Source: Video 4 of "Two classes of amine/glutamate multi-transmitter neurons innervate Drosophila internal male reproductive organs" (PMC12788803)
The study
The authors map the motor neurons that innervate the internal reproductive organs of male Drosophila melanogaster (seminal vesicles, accessory glands, ejaculatory duct), their transmitters and receptors, and test what they do in fertility. They also image spontaneous muscle activity in these organs.

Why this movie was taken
It is one of a set of calcium movies of different parts of the tract. The flies carry MHC-GCAMP8m, a calcium sensor expressed in muscle under the myosin heavy chain promoter (brighter when calcium rises). No treatment is mentioned. It is a single greyscale panel, 720 by 720 pixels, without labels, clock or scale bar; frame interval and scale are not stated. The caption gives the region as the junction of the seminal vesicle and the ejaculatory duct, but nothing in the frames marks which part is which, and the match between the view and the caption could not be confirmed from the frames alone.

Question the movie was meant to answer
Where and when does muscle calcium change in this region, does any change spread, and does the tissue move with it?

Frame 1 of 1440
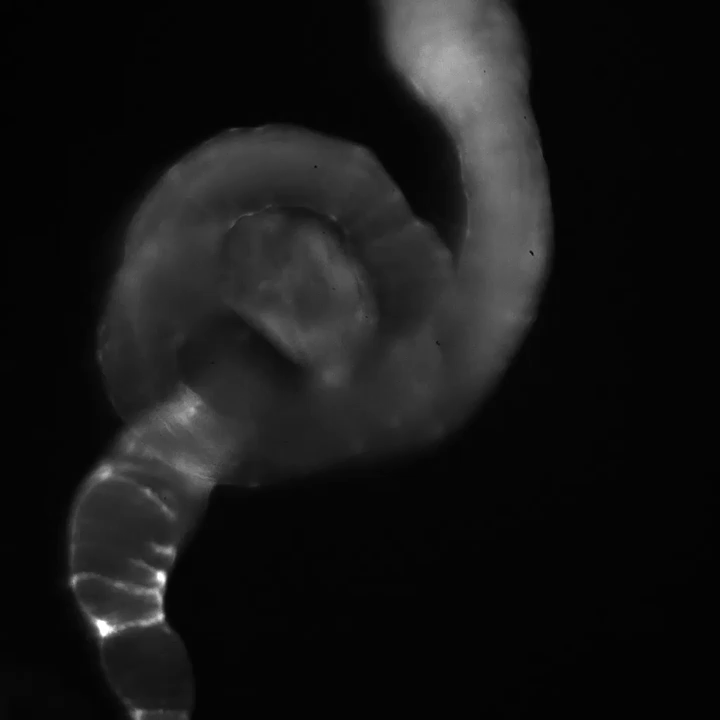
This is part of the male fly's sperm-producing and sperm-delivery tract: epithelial tubes wrapped in muscle, which squeeze to store and move sperm and seminal fluid. In such visceral muscle, a rise in cytosolic calcium lets myosin pull on actin, so fibres running around the tube narrow its lumen. The study describes motor neurons that release an amine plus glutamate onto these organs, but with no treatment mentioned, the movie probes spontaneous activity. GCaMP8m in the muscle will show where calcium rises, whether it spreads, and whether the wall moves with it.

A wide, coiled tube meets a narrower one with a different muscle appearance. The caption implies seminal vesicle and ejaculatory duct, but I cannot assign them from this frame. The coil would also fit a testis, which in the fly is a tube of about 2.5 coils held in a tight muscle sheath and joined to the seminal vesicle (PMC5769643). The narrow tube carries discrete, roughly circumferential bands, probably muscle fibres or bundles, with dim wall between them. The brightest band lies at a waist, and the wall bulges on either side, which fits local contraction with raised calcium. A fixed constriction, or thicker muscle holding more sensor, would look the same. The coiled tube has a smoother, diffuse signal, so its sheath may be thinner or quieter, although depth and focus also affect its brightness. Changes over time must separate active calcium from resting sensor signal.

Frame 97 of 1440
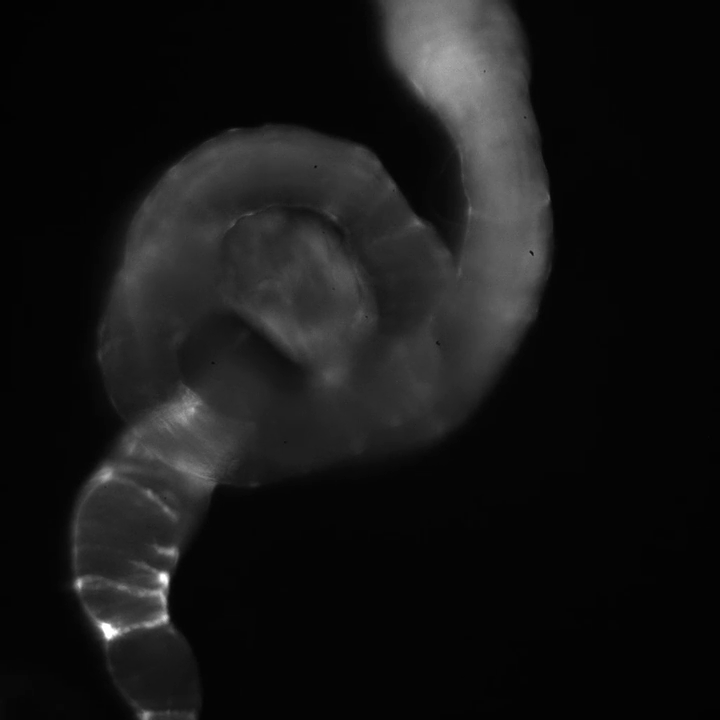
Individual muscle fibres around the wide, coiled tube are firing separately, so my suggestion that its sheath might be quieter looks wrong. Thin circumferential lines and bright points at the wall come and go at different sites. At this moment, two points face each other across the straight limb, probably one ring fibre seen edge-on at both sides, while another line crosses the coil near where the limbs meet. This suggests local GCaMP8m transients rather than a rise throughout the sheath. No wave crosses the whole tube, which keeps nearly the same calibre, so any squeezing is weak.

The narrow tube's fibres fire too. Near frame 34 a spot brightens on its convex wall just beyond the waist, then a thin fibre between the waist and the next long band, and near 94 a fibre alongside that long band. Each rises within a few frames, and the first two fade over a few tens of frames. The established bands keep nearly the same brightness, which favours sustained tone or high resting sensor signal there. The tube's far part swings toward the concave side of its bend twice, by about 5% of the tube's width; it returns after the first swing, which peaks near 46, and is at the peak of the second now. The second swing starts before its fibre lights, so muscle outside the view may supply the pull, though fluid movement is possible.

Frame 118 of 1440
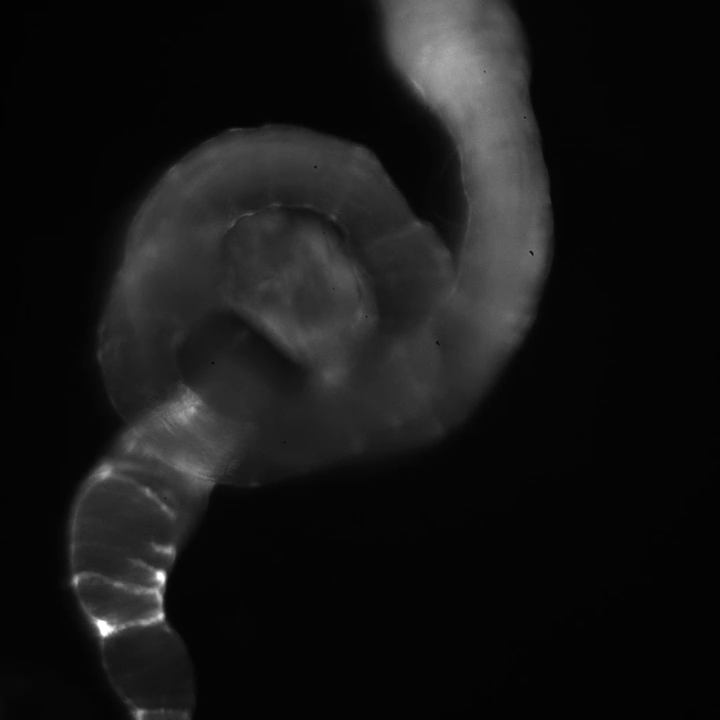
The paired calcium signal on the wide tube's straight limb has ended: the two facing wall points fade early in the interval and do not return. That fits a brief transient in one ring fibre, although a small focus change could also dim an edge-on fibre. The line crossing the coil near where the limbs meet outlasts it, so this fibre may hold calcium longer, or the line may partly be resting sensor in a fixed fibre. Fibres low in the limb, near the cleft with the coil, light late and are still bright at the end. No front joins them to the earlier site, and the wide tube keeps its calibre, so muscle activity here still looks local and mechanically weak.

The narrow tube completes its second swing: from the peak at the start it returns toward its convex side, most of the way within about 12 frames, then settles. The fibre beside the long band loses roughly two-thirds of its calcium rise over the same interval, while the established bands keep their brightness. Relaxation or elastic recoil after a brief pull would explain the return. The fibre's fading with it leaves a local contribution possible, but cannot separate that from a pull beyond the view.

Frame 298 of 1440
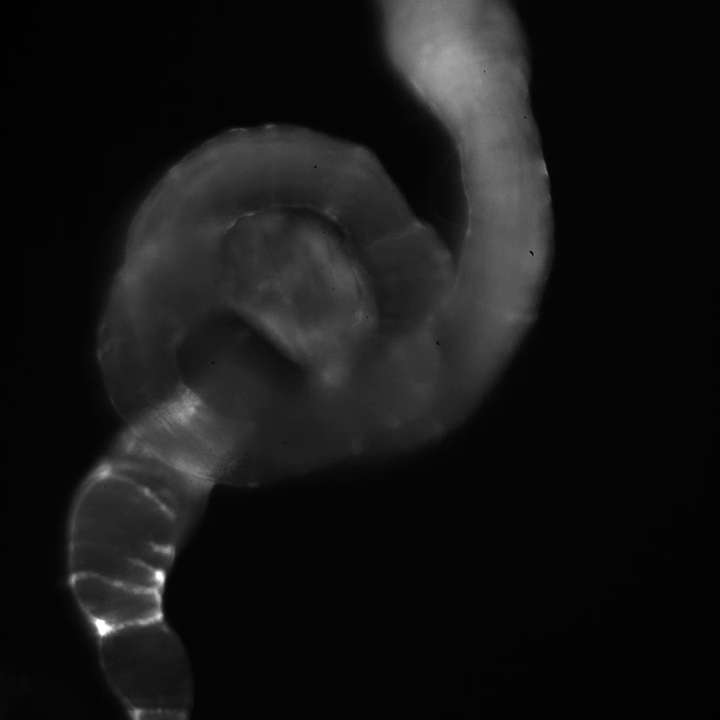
Ring fibres in the wide tube's straight limb keep firing in small groups. Early in the interval, wall points on its two sides brighten and several parallel lines sharpen across the coil where the limbs meet; most then fade. Later, bright lines cross the upper limb and the activity climbs: a ring lights near frame 259, then rings nearer the limb's widening light in turn over about 20 frames and weaken. Lines spanning the tube fit calcium rising along whole fibres, and this sequence suggests a short spread between neighbours, though separate firing in that order would look the same. Most other sites show no steady progression, and a fast wave could be missed.

One line across the coil persists throughout, so it is probably largely resting sensor or sustained calcium in a fixed fibre, with brief transients in fibres beside it. The limb's calibre barely changes, so these events may maintain tone rather than propel contents.

The narrow tube drifts slightly toward its convex side with its bands and waist unchanged, which suggests slow relaxation or passive movement.

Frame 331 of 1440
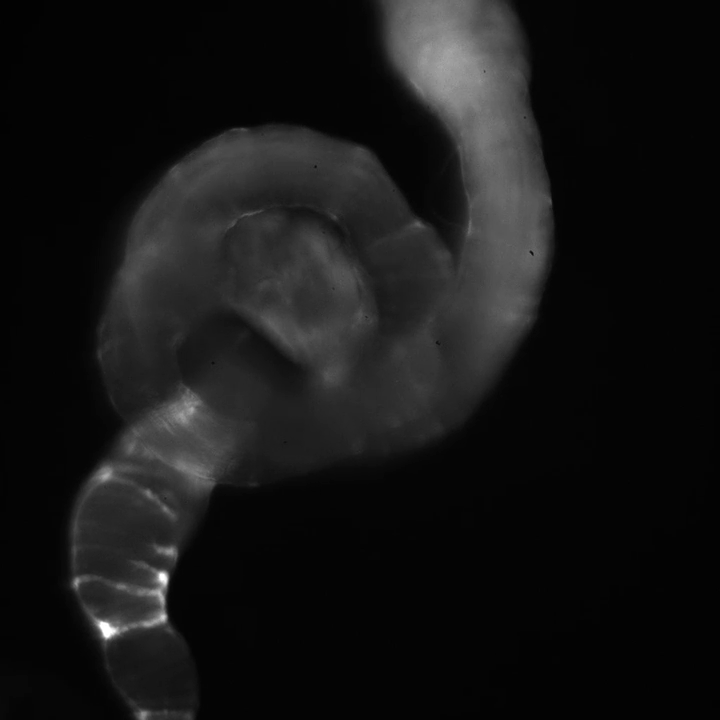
Ring fibres of the wide tube keep giving brief, scattered calcium transients. The outer-wall point left from the last interval fades. Faint lines and wall points then appear at other levels of the straight limb, and around the middle of the interval a second line sharpens across the coil beside the persistent one, then dims. Later, a point on the limb's inner wall brightens and is still visible at the end. The order of sites shows no steady direction, so fibres or small groups are probably activated separately, and the limb does not visibly narrow.

The narrow tube stays still for most of the interval, then swings sideways abruptly near the end. Displacement grows toward its far end while the part beside the coil hardly moves, so the tube bends about that attachment. Its bands do not brighten and its waist keeps its width. The quick onset makes slow drift less likely; a pull by muscle beyond the view is probable, though fluid movement could also do it.

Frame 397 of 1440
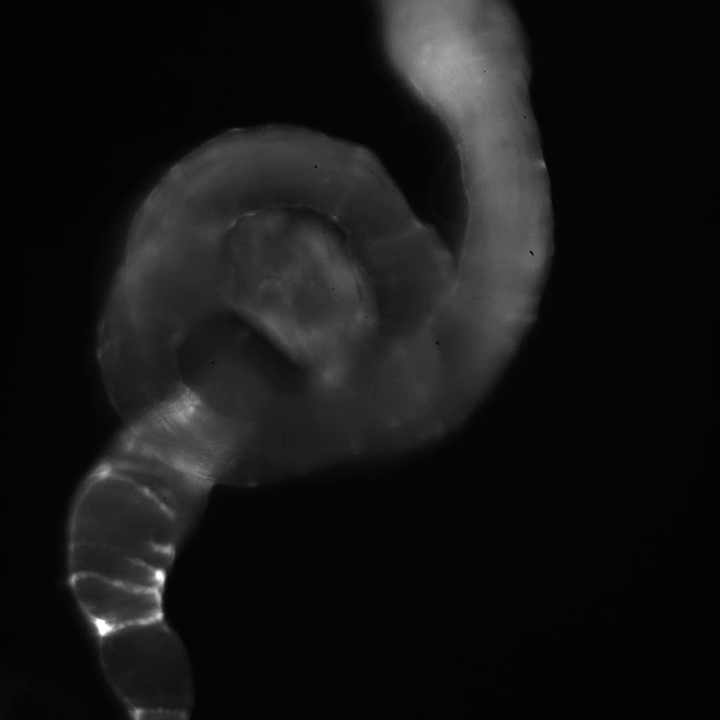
Ring fibres of the wide tube now pass activity between neighbours. The bright inner-wall point from the last interval becomes the start of a sequence: between frames 331 and 355, rings light one after another toward the limb's widening, each soon spanning the tube between bright points on both walls, while lower rings and short lines across the coil also light. Recruitment of successive rings over about 25 frames is a short spread along the limb, perhaps by coupling between fibres or by a moving input. It ends near the widening and fades within a few frames. Firing then drops to fewer, scattered sites, and a point lights on the outer wall at the end. The limb keeps its calibre, so the force is still small.

The persistent line across the coil loses its bright wall end, and it dims and sharpens again in between, so it probably includes some changing calcium as well as resting sensor.

The narrow tube completes its swing near frame 334 and has come most of the way back by about 350, nearly as quickly as it went out. It then eases slowly toward the convex side, with its bands and waist unchanged. A quick return followed by slow creep fits release of a pull, then passive settling.

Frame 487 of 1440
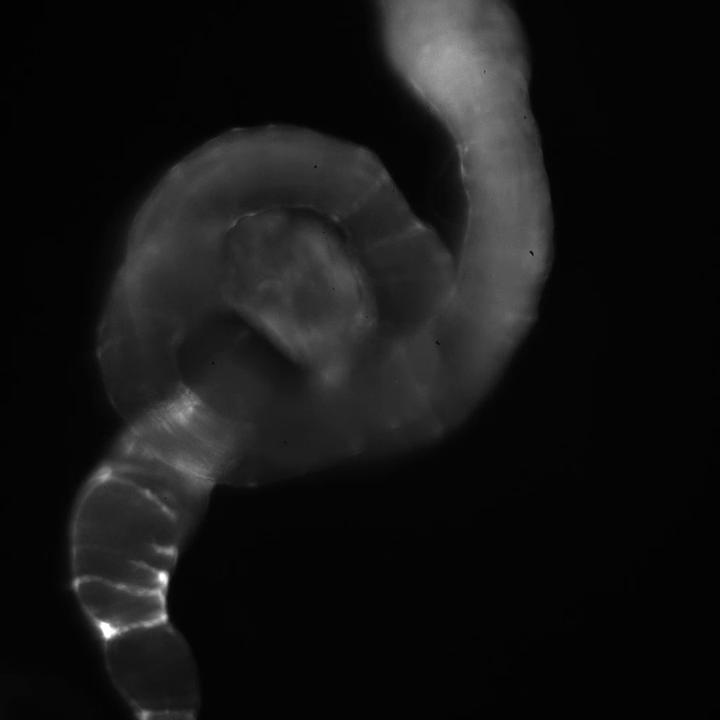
Ring fibres of the wide tube stay active in brief bouts, the largest in the straight limb. GCaMP8m first brightens at points on opposite walls with lines between them, fades, then reappears at other levels and near the widening. Near frame 457 two rings light in the limb; over the next 20 frames the wall between them fills in, and rings closer to the widening light while the first ones fade. Neighbouring fibres are recruited together here, with a short shift toward the widening. Late on, a second line sharpens across the coil beside the persistent one and remains at the end, while the persistent line regains its bright wall end. That recovery strengthens the case for changing calcium in this fibre. No front links the limb and coil, and neither visibly narrows.

The narrow tube creeps slowly further toward its convex side until near the end, then swings abruptly toward the concave side of its bend. Its far part moves most and slightly away from the coil, with the waist and bands essentially unchanged. A fast pull after slow settling suggests intermittent contraction beyond the view, although fluid movement remains possible.

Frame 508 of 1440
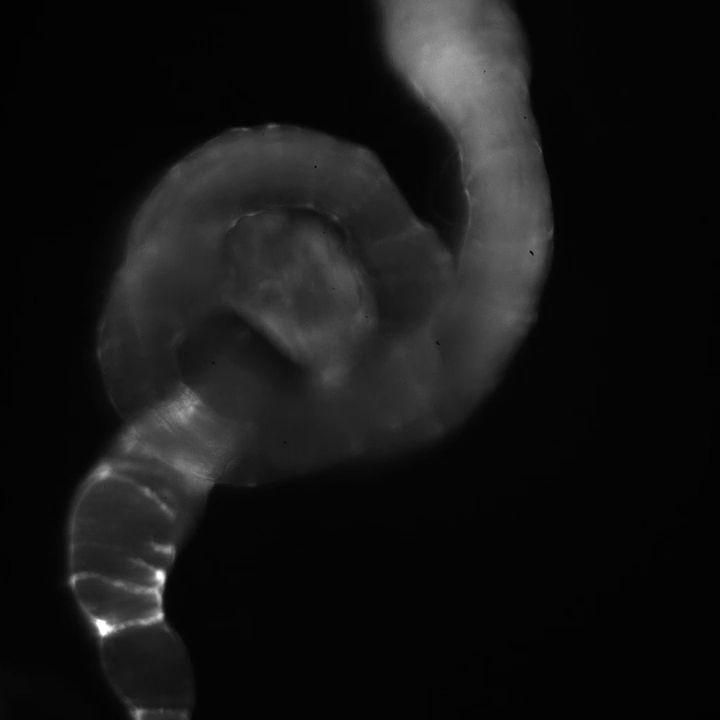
Ring fibres of the wide tube keep firing briefly, in the coil and the straight limb together. The second line across the coil, newly lit at the last note, has nearly gone by the end, and the persistent line's bright wall end dims again. This supports changing calcium in both fibres, since the coil around them stays in place. In the straight limb, the inner-wall point weakens while GCaMP8m brightens at points on both walls at other levels, with lines across the tube. These look like separate fibre activations; no front connects coil and limb, and neither visibly narrows.

The narrow tube peaks near frame 490 and then returns toward the convex side, most of the way within about 10 frames and more slowly after that. As it returns, a spot brightens in its part next to the coil near 499 and stays lit, probably a fibre there switching on, while the established bands and waist are unchanged. The fibre lights after the swing has peaked, so it cannot have started that swing. A brief pull from beyond the view, then relaxation or elastic recoil, still fits, although fluid movement is not excluded.

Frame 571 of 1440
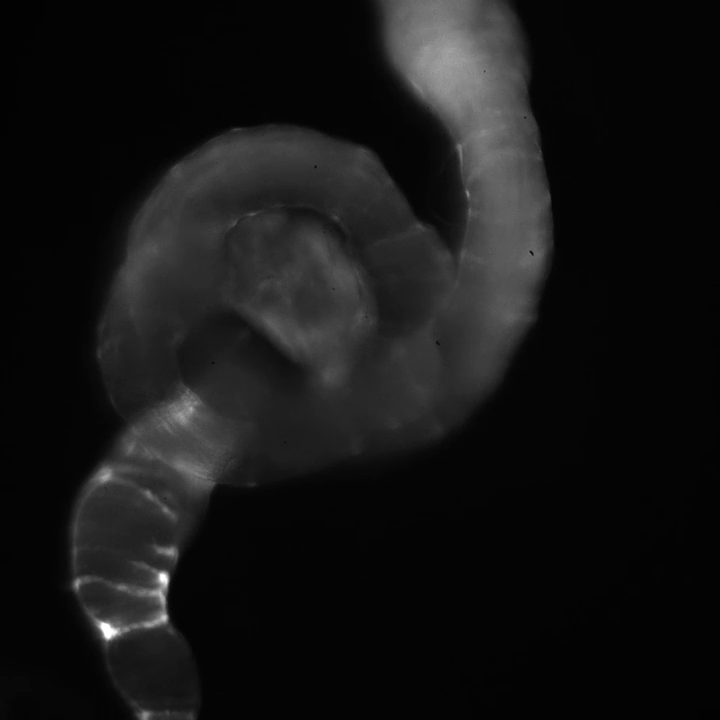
Ring fibres of the wide tube's straight limb keep firing in successive groups. The wall points from the last note fade as a mid-limb group strengthens, with a very bright outer-wall end and lines spanning the tube; between about frames 514 and 541 its active edge shifts a short way toward the widening, then it fades. After a short lull with single rings at the widening and low in the limb, GCaMP8m brightens on opposite walls just below the widening, and by the end several parallel lines cross the limb there, with inner-wall points reaching further toward the coil. Neighbouring fibres are probably recruited together, with calcium activity spreading over a few rings at most. The persistent line across the coil stays, varying slightly in sharpness. The limb keeps its calibre, so the force remains small.

The narrow tube creeps toward the convex side of its bend, then jumps abruptly back toward the concave side and slightly away from the coil. This repeats the earlier swing in direction and speed, strengthening the case for recurrent contraction beyond the view. Its bands and waist are unchanged, and the coil stays put, so the limb's activity is unlikely to be pulling it.

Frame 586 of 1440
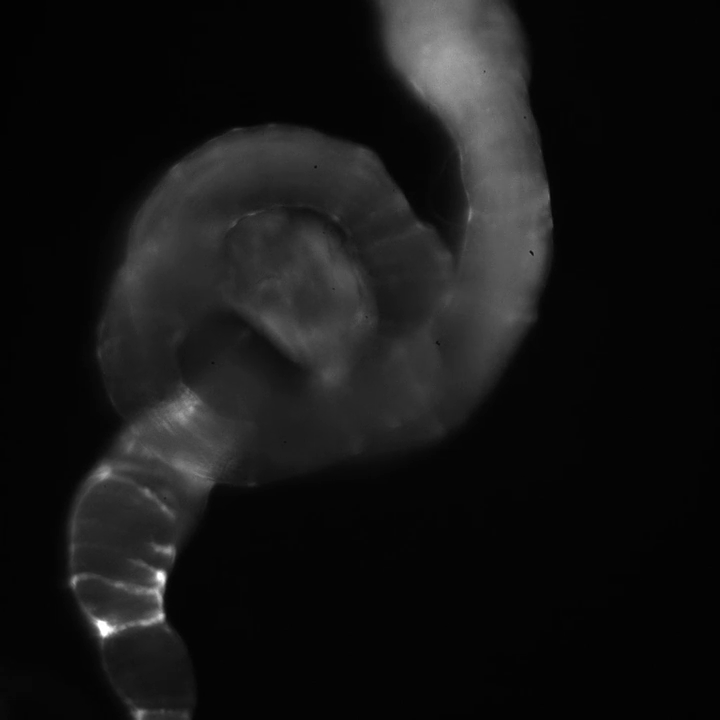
Ring fibres in the wide tube's straight limb hand activity from the upper group to rings at mid-limb. The parallel lines and inner-wall points below the widening fade over the first half of the interval, while mid-limb rings that were already weakly lit brighten, with strong points on both walls and lines between them that last to the end. The active region therefore moves down the limb, away from the widening, opposite to the shifts seen earlier. This may be a short spread between neighbours or two groups overlapping in time. The persistent line across the coil stays, with faint short lines beside it. Neither limb nor coil visibly narrows, so this remains local, mechanically weak activity.

The narrow tube reaches the peak of its swing near frame 574 and returns toward the convex side of its bend within about 12 frames, with the largest displacement at its far end. This return is about as quick as the swing itself; only the creep that follows such swings is slow. Its bands keep their brightness and its waist its width. Release of a brief pull from beyond the view fits, although returning fluid could also move it.

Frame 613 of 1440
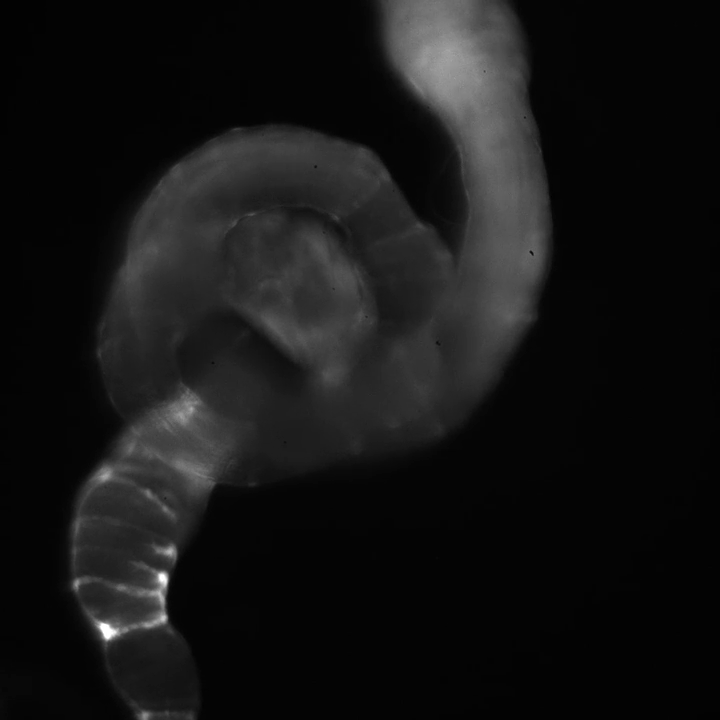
Muscle fibres in the narrow tube fire again, now with a slight narrowing of the wall. Near frame 592 GCaMP8m brightens at blurred spots on opposite edges of the tube close to the coil, probably one ring fibre out of focus. Late in the interval, a line emerges across the bulge between the band nearest the coil and the short inner-wall band, where the wall had been dim, and it is bright by the end. The bulge narrows there by about 1–2%, as expected if this fibre pulls on the wall, while the waist does not. The tube's established bands hardly change. The tube, which had been easing toward its convex side, starts swinging toward its concave side just before the bulge fibre lights, so this fibre did not start the swing, and earlier swings happened with no such line. It may add force locally, or both may follow a shared drive.

Ring fibres in the wide tube's straight limb fire near the widening, with inner-wall points and cross-lines, then fall unusually quiet. A second line later sharpens across the coil beside the persistent one. No front connects these sites, and the limb keeps its calibre.

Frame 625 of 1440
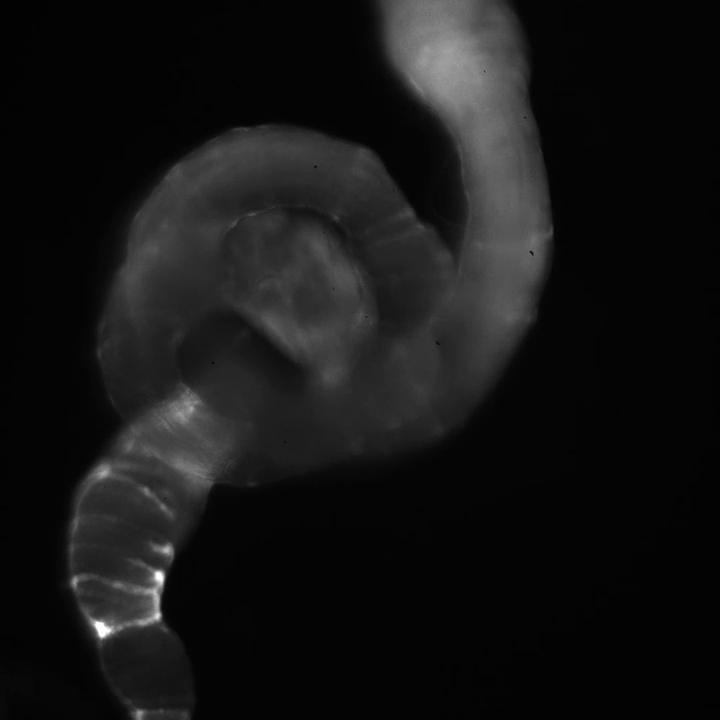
A second group of fibres in the narrow tube fires, just on the coil side of the waist, and the wall moves with it. As the swing passes its peak near frame 616, GCaMP8m brightens several lines between the long band and the waist from about 619, strongest on the concave wall. Over the next frames the tube here narrows by about 4%, and its concave wall is drawn in more than its convex wall. At the same time the tube moves rapidly toward its convex side and past its previous resting position. Passive recoil would stop near rest, so local contraction probably drives this movement, at least in part; the match in place and time is the clearest link so far between visible calcium and motion. The waist itself and the brightest band keep their width. The bulge fibre stays lit, dimming mainly toward the concave wall, and has only begun to lose its calcium by the end.

In the wide tube, the second line across the coil fades, and short lines sharpen beside the persistent one. By the end, a ring fibre lights across the middle of the straight limb with a bright outer-wall point. No front links these sites, and the limb keeps its calibre.

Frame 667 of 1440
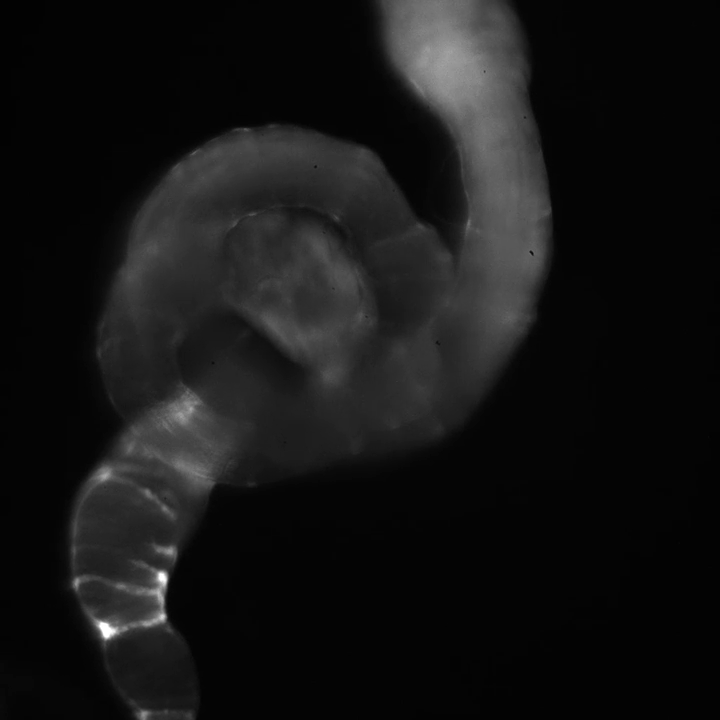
The narrow tube's contraction near the waist reaches its maximum and then lets go. The fibres between the long band and the waist stay bright until about frame 637, when the tube there is about 6% narrower than before they fired and its far part lies furthest toward the convex side. As their calcium falls, the wall widens again and the tube moves back, so contraction and relaxation both follow the local signal. The bulge fibre fades over the same period. From about 660 the tube carries on toward its concave side in a new swing, with no new fibre lighting in the view. Swings toward the concave side therefore do not need these fibres, and probably have another source, whereas the movement toward the convex side here had a visible local one.

Ring fibres in the wide tube's straight limb keep switching on separately. The mid-limb line and outer-wall point fade, GCaMP8m then briefly marks a line across the widening while the inner wall near the cleft with the coil brightens, and by the end points light on both walls back at mid-limb. The short lines beside the coil's persistent line fade. These sites show no continuous wave, and the limb keeps its calibre.

